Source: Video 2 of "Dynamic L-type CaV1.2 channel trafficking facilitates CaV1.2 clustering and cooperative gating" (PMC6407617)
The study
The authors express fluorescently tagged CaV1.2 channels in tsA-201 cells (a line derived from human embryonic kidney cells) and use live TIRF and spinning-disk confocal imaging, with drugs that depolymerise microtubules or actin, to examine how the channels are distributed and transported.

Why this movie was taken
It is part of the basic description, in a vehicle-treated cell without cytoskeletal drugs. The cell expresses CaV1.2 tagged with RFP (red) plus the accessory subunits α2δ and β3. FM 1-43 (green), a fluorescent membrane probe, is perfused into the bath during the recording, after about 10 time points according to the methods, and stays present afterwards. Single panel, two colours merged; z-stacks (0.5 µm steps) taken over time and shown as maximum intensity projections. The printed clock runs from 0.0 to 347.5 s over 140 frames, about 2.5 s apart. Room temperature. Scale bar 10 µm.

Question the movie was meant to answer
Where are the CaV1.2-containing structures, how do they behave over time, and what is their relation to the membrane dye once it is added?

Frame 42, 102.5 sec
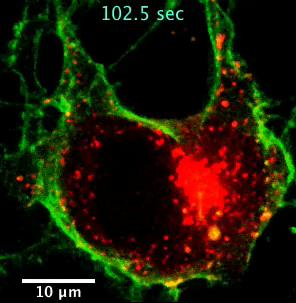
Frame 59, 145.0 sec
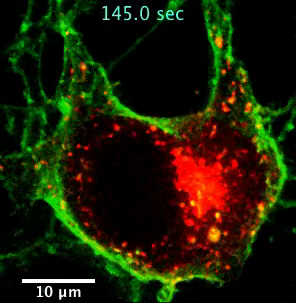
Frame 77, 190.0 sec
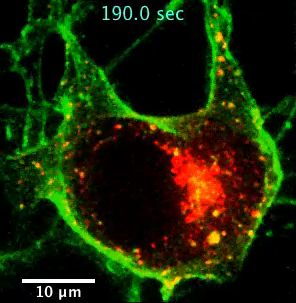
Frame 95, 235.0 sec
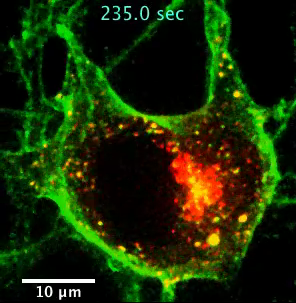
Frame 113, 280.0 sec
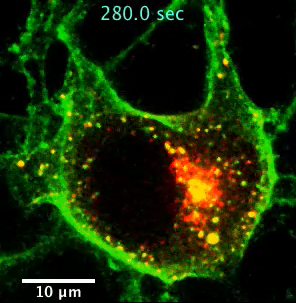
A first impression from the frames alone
A dye-free channel compartment docks at the margin, lingers, and later leaves carrying dye. Seen: the compartment reaches the margin by about 90 s, stays compact and overlaps dye, carries strong dye inward near 235 s, returns by 280 s, and moves inward again after about 330 s. Inference: a long dwell with dye gain but no collapse fits local collection of endocytic vesicles, or brief connection to the surface followed by retrieval. Back-and-forth motion also suggests opposing motors or a loose tether. Continuity through the bright margin is likely but not proven.

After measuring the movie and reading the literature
Channel compartment lingers at cell edge, gains dye
One compartment packed with calcium channels travels to the cell edge, stays there for over a minute and a half on the movie clock, carries a surface-membrane dye when it leaves, and moves inward, back and inward again; the authors had already picked out this same compartment for a figure and a movie of its own.

First, what failed: I thought the compartment left the edge as two touching membranes, one red and one dye-filled. Tested against other spots, its red-green offset was not unusual in 0 of 13 frames exceeding controls at frames 80-92. I withdraw that as a finding. How the dye entered is therefore untested.

What is seen, in one compartment of one cell, is real. A bright CaV1.2 body about 1.1 µm wide waits nearly 4 µm from the edge, moves out between 80 and 92 s and carries essentially no FM 1-43 on the way, although the rim is already stained. It stays near the edge for about 100 s on the movie clock, moves modestly inward from about 197 s, returns by about 275 s and departs again after 330 s, reaching 4.4 µm at the last frame.

While docked, its green equals the rim's and could be overlap. Once clear of the rim, a separate green peak sits on the body in all 8 sampled frames from 80 to 94, so by then the dye travels with it. Red stays compact but is display-clipped, so the movie cannot exclude that some channels reached the surface. Identity is weakest in the crowded rim at frames 45-57.

Two readings of the dye gain remain. The authors propose direct exchange through a pore. The first reader's alternative, collection of endocytic vesicles, draws some support from one moment at 132.5 s, some 40 s after arrival, when the body swings inward and is still mostly red, and from red spots deep in the cell that also gain dye. Neither is decisive: one is a single excursion, the others were not tracked individually, and both are projections.

The source paper contains the event. Video 7 is an arrowed crop of this cell, matching in 12 of 12 frames tested, and follows the return and final exit. Fig. 2A shows this compartment from cytoplasm to membrane to cytoplasm, and Fig. 2B plots dye and channel signal. The text reports lingering, dye uptake, inward movement and no complete merging. Among four other movies opened, one independent case, Video 16, lingers and then fragments. Retention at the surface with reopening pores is known for other receptors, and endocytic recycling of CaV1.2 for HL-1 cells.

So this is the authors' own example, with a mechanism still open, and one caution: figure and movie clocks disagree about threefold.

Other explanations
1. Direct transient pore to the plasma membrane, then retrieval (the authors' kiss-and-linger): about 35%. For: dye first separable on the body after contact; body never spreads. Against: mostly red body at 132.5 s, one frame. Rim overlap hides the critical 135-190 s.
2. Projection or identity switch, a different dye-positive body leaving with or instead of the first: about 15%. For: crowded rim at frames 45-57, seven large steps. Against: otherwise small steps (median 1.2 px), and the authors' arrows follow the same object.
3. Channel registration, timing or ordinary spot asymmetry explains the two-part look: cannot be excluded, although the green-red shift of the body changes sign with time while a large control body does not.
4. Dye signal merely overlying rim: excluded for frames 80-94 by line profiles, not for 90-190 s.
Opposing motors or a loose tether: untested.

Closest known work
PMC6407617 (source; opened, passages and two figures): the same compartment, lingering, dye gain and retrieval. Left as new: the return trip described in words, the mostly red frame at 132.5 s, and the clock mismatch; none is a new phenomenon.
PMC4217495 (opened, passages): nearest other paper. Receptor vesicles stay at the membrane, close and reopen a pore and retain cargo, also mCherry-TfR-SEP in HEK293. Differs: pH-sensitive tags, TIRF, other cargo, seconds, no inward-outward cycle.
PMC6135870 (opened, passages): CaV1.2 internalised in HL-1 cells (time constant about 7.5 min) and sorted to Rab11a endosomes. Differs: antibody labelling, no single-compartment dye history.
PMC9359993 (abstract only): kiss-and-run of Rab5 vesicles with sorting endosomes.
PMC8197997 (opened; the search words found only the reference list).

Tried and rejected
Two apposed membranes at frames 80-92: suggested by half-body greens and fixed-circle offsets, not supported by the mask-restricted test against control spots, so withdrawn as a finding. That test did pick out frame 54, a case visible by eye, but it is conservative because red is clipped and controls may include truly asymmetric spots.
Overlying rim as sole source of green: rejected for frames 80-94 by profiles, not for 90-190 s.
The smaller control body in a check was unusable because its tracker jumped. Rim distance is approximate to a few pixels. No frozen or cut stretch in the frame differences; small bumps near frames 60, 90 and 120 look like key-frame effects (inferred).

